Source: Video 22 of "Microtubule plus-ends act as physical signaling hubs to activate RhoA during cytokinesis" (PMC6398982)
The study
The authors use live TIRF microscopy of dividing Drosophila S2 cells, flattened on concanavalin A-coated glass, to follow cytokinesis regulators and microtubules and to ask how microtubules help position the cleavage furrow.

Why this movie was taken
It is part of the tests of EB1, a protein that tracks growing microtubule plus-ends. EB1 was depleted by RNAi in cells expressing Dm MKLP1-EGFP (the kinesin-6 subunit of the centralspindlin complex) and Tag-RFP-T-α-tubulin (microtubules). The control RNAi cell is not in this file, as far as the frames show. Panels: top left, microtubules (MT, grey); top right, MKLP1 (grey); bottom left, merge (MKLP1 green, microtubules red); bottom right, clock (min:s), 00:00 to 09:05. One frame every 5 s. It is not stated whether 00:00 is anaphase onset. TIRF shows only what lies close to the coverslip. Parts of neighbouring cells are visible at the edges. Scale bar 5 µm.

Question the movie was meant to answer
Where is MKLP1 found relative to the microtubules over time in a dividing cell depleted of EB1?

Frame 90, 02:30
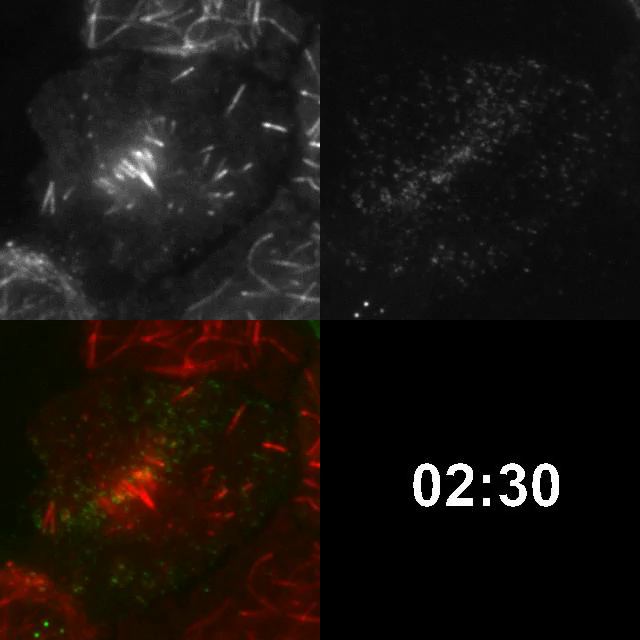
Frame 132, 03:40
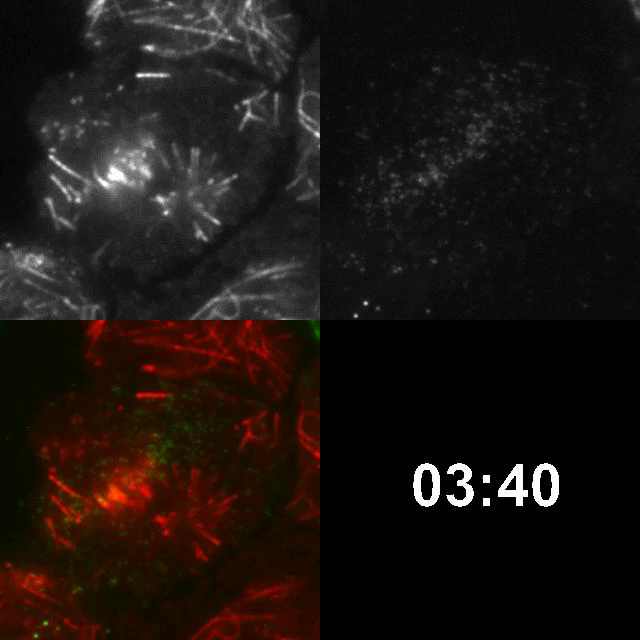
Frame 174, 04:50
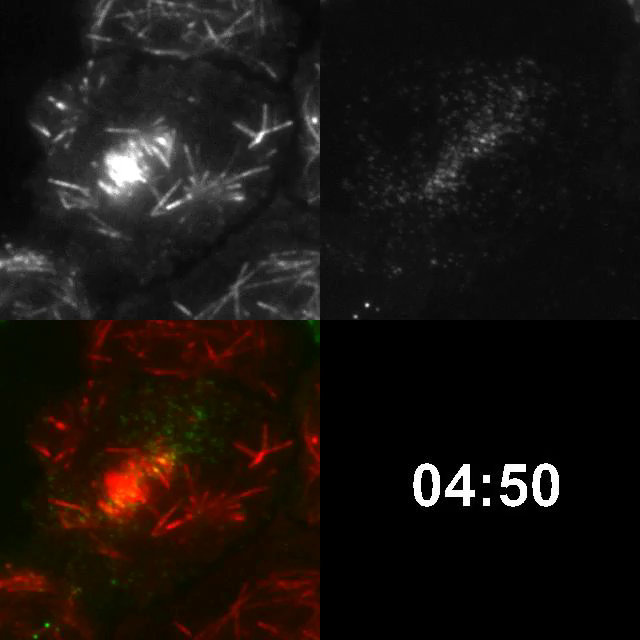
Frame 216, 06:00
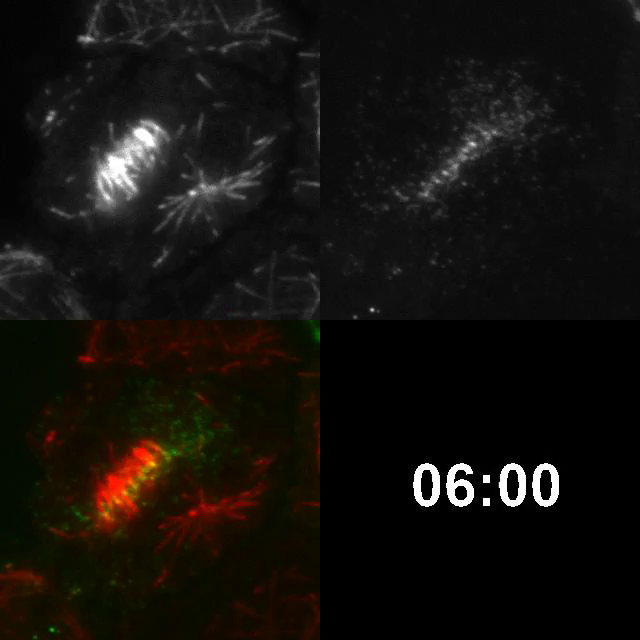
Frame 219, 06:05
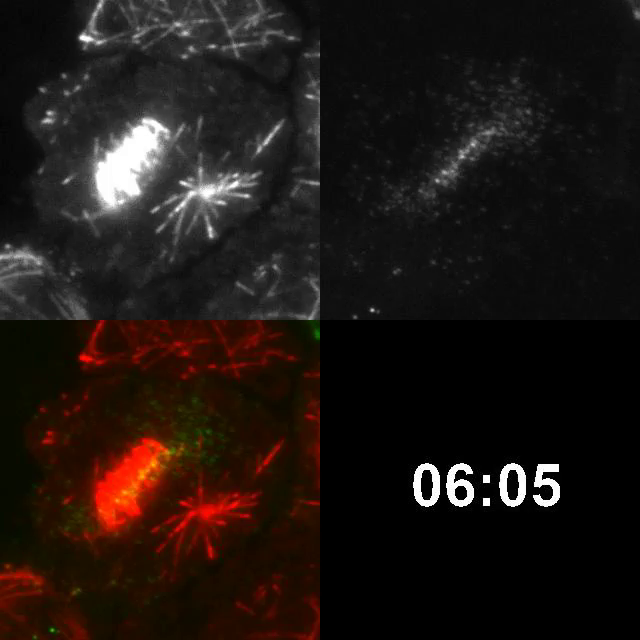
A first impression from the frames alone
The MKLP1 flank with many microtubules is lost, while the flank with few persists. Seen: from about 02:05 to 04:25, crossing microtubules repeatedly occupy the cortex at the lower-left end of the MKLP1 band, while the opposite end has few visible microtubules. The lower-left MKLP1 then thins and the band retracts from that margin by about 06:35. The microtubule-poor patch lasts to 09:05. From about 07:45 a long astral fan sweeps past the lower-left end, but MKLP1 does not return there. Inference: microtubule contact at the basal cortex is not what sustains the flank pool under EB1 RNAi. Astral microtubules might even strip MKLP1 or suppress its retention, with bundles and cortex as the two stable sites. The notes describe the patch but do not set the two flanks side by side as opposite outcomes. Caveats: one cell, and microtubules above the TIRF layer are invisible.

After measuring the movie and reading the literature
MKLP1 band ends differ; microtubule cause untested
In one EB1-depleted cell, one end of the equatorial MKLP1 band fades after microtubules crowd it while the other end lasts longer, but the evidence neither shows that microtubules remove the protein nor rules it out.

The tests that could settle the cause were not available: a second EB1 RNAi cell, acute removal of microtubules, or stacks above the TIRF layer. What follows rests on one cell with two flanks, and four proxy cells.

The dividing cell carries a diagonal band of MKLP1 puncta, with midzone bundles in the middle and a looser cortical zone at each end. The asymmetry is real. Microtubule cover at the lower-left end reaches 13-16% at 2.5-5.5 min, against 1.7-4.3% at the upper-right; lower-left MKLP1 then falls by about half and its end retreats about 2.5 µm.

The contrast is less clean than stated. Both ends contract, and the upper-right one loses about 1.6 µm by 2 min, before microtubules reach it. Nor does it stay microtubule-poor: after 6.5 min it has more cover than the lower-left.

Stripping by microtubules is neither shown nor excluded. Against it, correlations lie within shuffled nulls, the spatial link vanishes in the inner lower-left zone once position is removed, and landing sites show only a small fall, within error, over 75 s. For it, the outer upper-right zone falls from about 16 to 9-10 as microtubules arrive late. The high MKLP1 inside the late patch cannot answer this, because midzone bundles grow into that window.

The other movies are mixed. Of six flanks or patches that gain microtubules, one shows net loss (right patch, Video 3), three fall after a peak without net loss, and two stay at or near their peak (Videos 24 and 25). Of three cells with a microtubule-poor flank, two keep their signal there and one does not. In the control RacGAP50C cell both aster interiors measured clear strongly.

My preferred reading is inference: a cortical equatorial zone that narrows as other cortex clears and the midzone fills, unevenly because the spindle is off-centre. The modest part of the reader's inference, that dense visible microtubule contact is not needed to hold the flank pool, fits the upper-right rise at 4.5-6.5 min; deeper microtubules and residual EB1 leave it open.

The source paper reports the equatorial cortical pool, polar loss, and persistence of the pool in mutants that do not track tips. Its EB1 figures do not compare flanks. Aster-related cortical clearing is described for another protein. What is left is a one-cell description, scored low.

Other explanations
1. Flank microtubules strip or suppress MKLP1 (about 15%).
- For: LL loss follows microtubule arrival by about 2 min (1 of 1); outer UR late fall; Video 3 right patch (1 of 6 net loss). Rate-of-change and detrended correlations are all negative (LL -0.33 and -0.11; UR -0.06 and -0.04; a check up to about -0.2). LL raw spatial r=-0.37, inner LL -0.54.
- Against: call-30 correlations lie inside circular-shift nulls (LL rate -0.58 to 0.63); partial spatial r is -0.16, and 0.02 in inner LL. At LL landing sites (47 frames, 2932 px) the MKLP1 excess is 5.8 at -30 s and 4.5 at +75 s, a small fall within about two bootstrap SD; UR sites (70 frames) show a small non-significant rise. Video 24 left flank rises as microtubules arrive. Raw correlation of cover with MKLP1 over time is positive in LL (0.30 outer, 0.10 inner). The power of these tests is low.

2. Aster-scale clearing reaching the LL flank (about 17%).
- For: aster interiors clear in control Video 3, 2 of 2 windows, excess about 30 to 6-9.
- Against: LL microtubules cross one another and do not form an aster interior. Not separable from the best explanation in one cell.

3. LL membrane lifting out of TIRF (about 8%).
- For: LL lies at the cell edge.
- Against: tubulin background at S=5-20 is 0.37-0.70 at 4.2 min and 0.35-0.46 at 8.7 min, lower but not collapsed; crossing microtubules contaminate it, so the test is weak.

4. Display or flicker artefact (about 2%): MKLP1 background is steady at 11-13.

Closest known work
Nearest opened: PMC6398982 (source). Same proteins and cells; reports equatorial-cortex centralspindlin that survives loss of tip-tracking in mutants, and polar loss. Left as new: only a description of unequal flank contraction in one EB1 RNAi cell.
PMC9799973 (passages opened): C. elegans ECT-2 depleted from cortex near asters/centrosomes through Aurora A and flows; the authors had earlier credited astral microtubules. Similar aster-related cortical clearing; different organism and protein.
Abstract only: PMC7401816 (dynein removes polar cortical myosin II in C. elegans; precedent for stripping, other cargo), PMC8065111 (astral microtubules deliver CLIP170 against polar actin), PMC9016623 (Dictyostelium furrows start in aster-free cortex).
Vale et al. 2009, cited by the source for kinesin-6 on plus-tips and bundles, was not found by search and not read.

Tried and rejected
- My draft said Video 3's left patch does not drop as microtubules arrive, and that 0 of 4 movies lose signal at microtubule-rich flanks. Both were wrong on the numbers in a check and are corrected.
- My draft used the UR patch at 22% cover as proof against stripping; midzone bundles enter that window, so this is withdrawn as a test.
- Lagged and detrended correlations gave small negative values; with nulls the recomputed ones are not distinguishable from chance.
- Event-triggered analysis: no clear drop or gain.
- Cortical flow by cross-correlation: no net shift; fine flow not excluded.
- Level-7 LL end enters the neighbour; level 10 used.
- Video 25 values are raw, not background-subtracted; its lower end first dips (96 to 89) before rising to 119. Video 24 left also dips first (58 to 53, then 64).
- Windows placed by eye on compressed display movies; flanks in other movies carry different tags or plus-tip clusters and are proxies only.

